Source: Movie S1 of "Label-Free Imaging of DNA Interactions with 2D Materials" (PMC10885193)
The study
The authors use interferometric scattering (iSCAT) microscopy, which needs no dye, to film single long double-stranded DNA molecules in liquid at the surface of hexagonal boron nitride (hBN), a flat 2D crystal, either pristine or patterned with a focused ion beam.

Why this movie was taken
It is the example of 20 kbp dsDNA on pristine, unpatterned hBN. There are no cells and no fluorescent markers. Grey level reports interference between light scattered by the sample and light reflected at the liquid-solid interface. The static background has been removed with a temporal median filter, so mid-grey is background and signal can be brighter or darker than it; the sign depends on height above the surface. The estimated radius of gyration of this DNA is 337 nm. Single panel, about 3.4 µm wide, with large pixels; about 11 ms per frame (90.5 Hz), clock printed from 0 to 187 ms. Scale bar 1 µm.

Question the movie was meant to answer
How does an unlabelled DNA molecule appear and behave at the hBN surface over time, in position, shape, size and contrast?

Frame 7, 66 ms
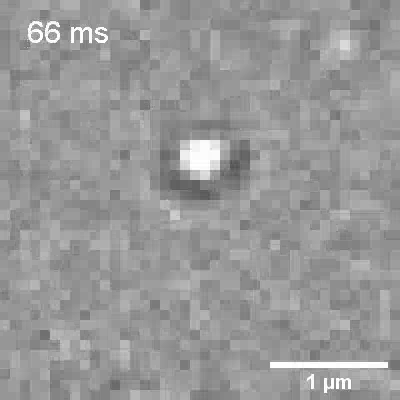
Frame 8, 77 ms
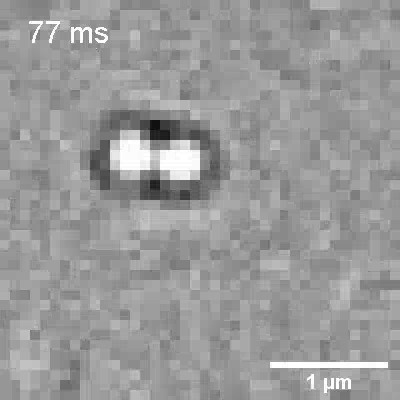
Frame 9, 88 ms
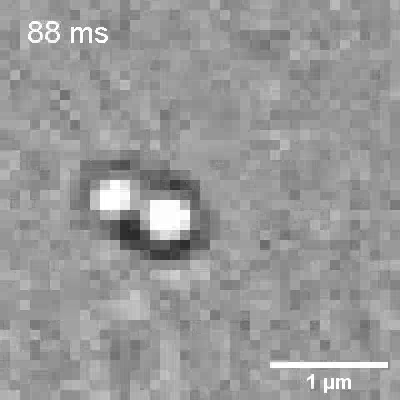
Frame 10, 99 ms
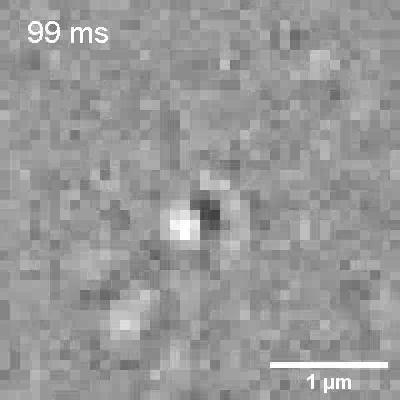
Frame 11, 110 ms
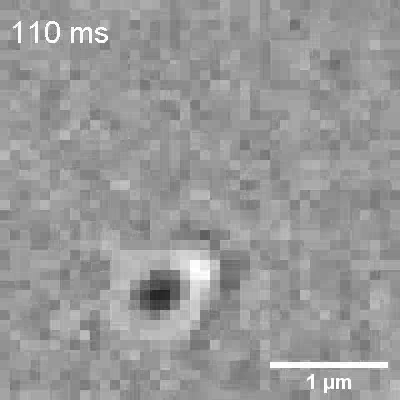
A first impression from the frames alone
Two DNA parts keep returning to about 0.4 µm separation while travelling over 1 µm, as if linked. Seen: two parts lie about 0.4 µm apart at 55, 77, 88, 110, 143 and 154 ms (closer, about 0.25 µm, at 99 ms), whether their contrast signs agree or differ. Meanwhile their common centre travels well over 1 µm. Established: two independent coils at about 1 µm²/s each should drift apart by roughly 0.9 µm rms over 100 ms. Inference: the parts may be physically linked, either as two segments of one chain or as two molecules joined by an entanglement, end-to-end contact or ion bridge. This pulls against the signal-strength argument for two free coils, and a linked pair of whole molecules would satisfy both lines of evidence. Caveats: resolution hides separations below about 0.3 µm, single-core frames interrupt the series, and shared flow would carry unlinked coils together.

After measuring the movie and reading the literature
Two DNA spots, probably one moving molecule
In one 18-frame movie, a DNA signal splits into two spots 0.3 to 0.45 µm apart in 7 of 17 frames while travelling 1.6 µm; this is best read as one molecule, as the authors already suggest, but whether its floppy shape or its motion during each frame makes the spots is not settled.

What is untested comes first. Nothing here labels the DNA ends, dilutes the sample or undoes the frame averaging, so one chain versus a pair, and shape versus motion, remain inferences from one particle.

What is seen: in 7 of 17 frames with signal the DNA spot is double, with peak separations of 0.35-0.46 µm, in some frames with opposite contrast. Its centre travels 1.6 µm between 55 and 154 ms. The 99 ms pair is marginal, four frames are single, and 55 ms has a third lobe. The first reader's distances are about right; two persistent parts are not established.

The reader inferred a physical link. Two free points starting 0.4 µm apart stay within 0.5 µm for nine frames in 4% of runs at 1 µm²/s and 0.1% at 3; with a 0.65 µm limit, 14% and 1%. So cohesion is supported, moderately.

I then ran the missing test, passing models through the same spot shape, noise, clipping and averaging. The pattern of at least five doubles in 12 frames with none beyond 0.5 µm appeared in 14 of 200 runs for a compact point at 3 µm²/s, 5 of 200 at 1 µm²/s, 2 of 180 for a single coil of Rg 337 nm, 0 of 70 for two end-linked coils and 0 of 70 for two free coils. This favours one object over two. It also counts against my first reading: an open coil alone gives wider spacing (median 0.51-0.54 µm). No model does well, the best reaching 7%, and the limit was set after seeing the data. At a 0.6 µm limit the counts are 29 of 180 for the coil, 50 of 400 for points, 2 of 70 linked and 1 of 70 free.

Motion must contribute, since each frame averages four raw ones, but lobe axes do not follow travel (46 degrees on average) and the path test is inconclusive (p 0.037-0.17). A point also splits too rarely: 32% of frames against 7 of 12.

The paper already speculates that the pattern comes from parts of one molecule and prints this particle in Figure S2. It reduces each blob to one centre and, in what I opened, plots no separation. S2 and S3 movies also show multi-lobed signals, but the fixed spacing was not tested there. The nearest other opened work measures DNA relaxation by fluorescence.

New is only a short separation series and a model comparison. A linked pair keeps about 5%. The unbinned raw data would decide between motion and shape.

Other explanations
Within the 88%: motion smear of a compact object, about 40%; extended coil with some smear, about 48%. Smear for: four raw frames averaged; point D = 3 gives doubles in 32% of frames, median 0.36 µm. Smear against: observed 58% of the 12 frames double; lobe axis versus travel 46 degrees on average, the random value; path test p = 0.065 (all), 0.17 (without 99 ms), 0.037 (opposite-sign pairs merged).
Two linked molecules, about 5%: for, cohesion. Against, 0 of 70 simulated runs, median 0.54-0.57 µm; but 2 of 70 end-linked runs fit a 0.6 µm limit, and only end-to-end linkage was simulated. Not excluded.
Two free coils, about 3%: 0 of 70, and 1 of 70 at 0.6 µm. Point-pair calculation: staying below 0.5 µm in all nine later frames 0.039 at D = 1, 0.001 at D = 3; below 0.65 µm, 0.14 and 0.011. Shared flow is not excluded.
PSF rings or filter ghosts, about 4%: isolated cores have one dark ring; the median spans 501 frames.

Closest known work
PMC10885193 (source, opened): same particle, same one-molecule explanation, stated as speculation; no separation series and no test against pairs. Nearest.
PMC4205855 (opened, passages): fluorescent 42 kbp linear DNA, area fluctuations give relaxation of 144 ms; same coil physics, no lobes.
PMC12177950 (opened, passages): DNA diffusion on hBN; the passages read concern ssDNA.
PMC11544927 (listed only): iSCAT particle tracking in 3D, not polymers.
Left as new: the measured separations in one particle and the simulation comparison.

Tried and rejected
First fit script gave no output. Unlimited two-PSF fits gave false close opposite-sign pairs. Successive-position path: suggestive by eye, not significant. My earlier claim that an open coil reproduces the spacing was narrowed: it is too wide. My earlier claim that resolution largely sets the spacing was withdrawn except for the lower limit. A separation series in S3 was not attempted because many frames are too noisy.

